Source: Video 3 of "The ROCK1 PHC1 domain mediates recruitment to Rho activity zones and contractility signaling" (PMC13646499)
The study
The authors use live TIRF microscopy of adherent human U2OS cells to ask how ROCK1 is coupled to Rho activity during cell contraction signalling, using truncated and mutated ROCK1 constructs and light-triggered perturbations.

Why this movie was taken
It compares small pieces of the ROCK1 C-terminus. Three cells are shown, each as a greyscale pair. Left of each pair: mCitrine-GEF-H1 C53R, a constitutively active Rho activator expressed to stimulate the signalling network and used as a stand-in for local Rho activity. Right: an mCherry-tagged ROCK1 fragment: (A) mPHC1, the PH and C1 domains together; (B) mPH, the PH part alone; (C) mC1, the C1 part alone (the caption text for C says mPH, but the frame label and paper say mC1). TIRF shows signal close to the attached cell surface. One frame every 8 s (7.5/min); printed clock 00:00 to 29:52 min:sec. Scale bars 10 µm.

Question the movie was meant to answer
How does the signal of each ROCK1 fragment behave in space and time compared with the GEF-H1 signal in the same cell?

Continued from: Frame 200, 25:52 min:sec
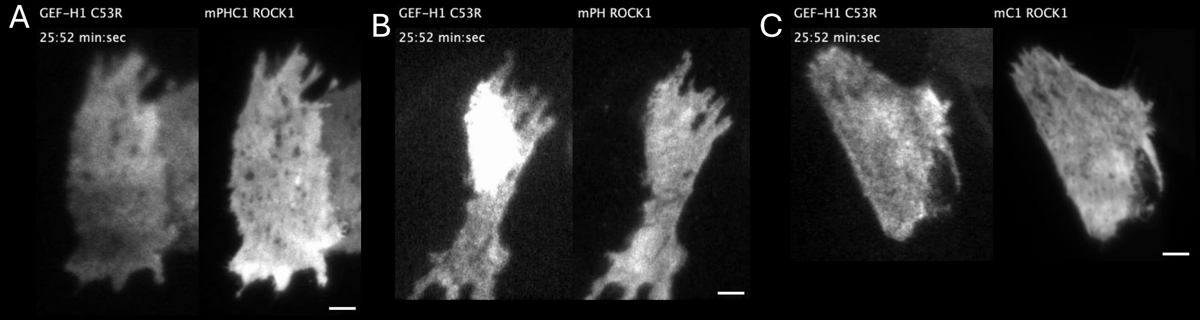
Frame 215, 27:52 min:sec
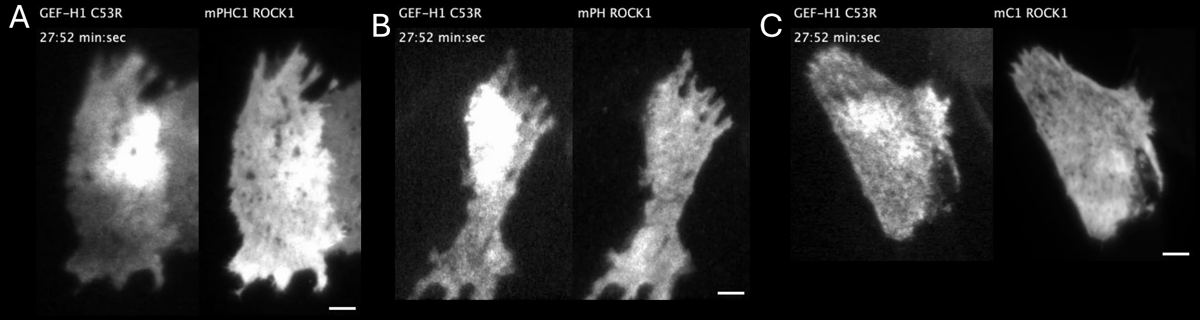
The Rho network fires again in the mPHC1 and mPH cells, and the mPH cell's order of recovery fits delayed inhibition. Its burst reaches the neck side by 26:16, clears the broad end first, leaves a small focus above the neck at 26:48 and is gone by 27:12. GEF-H1 then returns at the broad end by 27:28–27:36 and fills much of the mid-body by 27:52, so the region that cleared first has re-fired first, unlike at 11:12. This cycle is also slightly short, about 2 min. mPH shows no matching pulse.

In the mPHC1 cell, a patch of GEF-H1 smoulders at the neighbour-facing edge until about 26:48, then strengthens and spreads along the edge and into mid-cell within a minute, probably as self-amplification crosses threshold. mPHC1 is almost level while the patch smoulders, apart from its slow general rise. It then brightens with the spreading front, gaining about a fifth along the edge and about a quarter in mid-cell by 27:52, while the far tip barely changes. Recruitment thus scales with the strength of local Rho activation.

The mC1 cell rebuilds central GEF-H1 while its side patch persists; any rise in mC1 is spread over the whole cell.

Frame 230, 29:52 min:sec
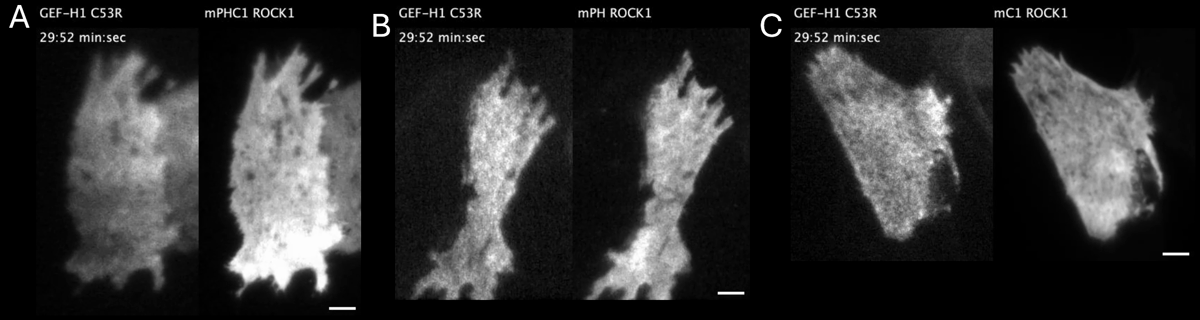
The Rho network in the mPHC1 cell runs one last wave and mostly switches off, again clearing last where it ignited. GEF-H1 crosses to the opposite edge and extends toward the far end by 28:32. By 29:12 the newly invaded side has dimmed, leaving a strong strip along the neighbour-facing ignition edge that is almost gone by 29:52. This repeats the 24:16 pattern, so sustained activation there probably outweighs simple wave-trailing inhibition. mPHC1 brightens in the same area, peaking in mid-cell near 28:32 with GEF-H1, and by 29:52 has lost about a fifth there. Toward the far end it is still raised at the end, as GEF-H1 is, on top of its standing brightness.

The mPH cell's burst moves toward the neck as its broad end clears by 28:56, and is gone by 29:12. In the mC1 cell, central GEF-H1 disperses as the side patch peaks, then weakens. mPH and mC1 show no clear local response to the end, although both have risen slowly. Overall, only the joined PH and C1 domains follow the Rho network: repeatedly, in the same places, and with no delay that 8-s sampling can resolve. Binding to active Rho, or to lipid made alongside it, would explain this; the movie cannot tell which.

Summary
In these U2OS cells, GEF-H1 C53R reports an excitable Rho network: self-amplifying activation spreads, then collapses, probably through delayed inhibition. The mPH cell fired every 2–3 min (onsets 00:16 to 27:28), its mid-body filling within tens of seconds and usually clearing within one or two minutes. The mPHC1 cell ran slower travelling waves, with whole-cell peaks near 01:28, 05:20, 08:48, 13:28, 18:24, 23:28 and 28:48. The mC1 cell mostly shifted activity between its centre (19:28) and a side patch (12:40).

mPHC1 rose and fell with every GEF-H1 wave: it crossed the cell with it (01:12–02:48), split with it (09:52, 13:52), formed the same ring (18:40) and was left in the same edge strip (24:16). This rides on a high baseline that is always brightest at the far tip. mPH and mC1 showed no comparable waves. All three fragments also rose slowly, independently of the pulses.

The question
The movie answers this clearly for these cells. mPHC1 follows GEF-H1 in space and time, with local correlation near 0.98 and no delay resolvable at 8 s; where GEF-H1 changes by about 80%, mPHC1 changes by about 30%. mPH and mC1 change by only 2–3% in their active regions, even in intense bursts, and the larger mC1 rises are uniform across the cell. Neither half alone is therefore enough. Channel leakage or changing membrane contact is unlikely to explain mPHC1: in the study's companion recordings, free mCherry changes by under 1% with GEF-H1 waves, and point-mutated tandems by only about 1–6%. Limits are one cell per fragment, display saturation in strong bursts, and GEF-H1 standing in for Rho.

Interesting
1. mPHC1 follows Rho activity without the coiled-coil Rho-binding region and without lag, so it must exchange quickly. Confidence in the tracking is high; its binding partner is not shown here. A review reports that active Rho interacts with the ROCK1 PH–C1 tandem, citing this study (PMC13737125); lipid made alongside Rho activity is an alternative. Test with acute Rho inhibition, lipid sensors and photobleaching.

2. The slow rise is shared: mPHC1 and its cell's resting GEF-H1 both climb by roughly half to double, the neighbouring cell also brightens, and mPH rises about twofold. Ongoing expression or closer attachment could cause it. Confidence that it is not wave recruitment is high, in its cause low. Test with an inert membrane marker and total-fluorescence imaging.

3. The mPHC1 cell's peaks spread from about 3.5–4 min to about 5 min apart as the waves strengthened, and most ignited at the edge facing a neighbouring cell, where the last two also cleared late (24:16, 29:12). Cell–cell contact, adhesions or cortical structure may sustain Rho activation there. Confidence is moderate in the pattern, low in the mechanism. Test with a Rho sensor plus adhesion and myosin markers, and local light activation at different edges.

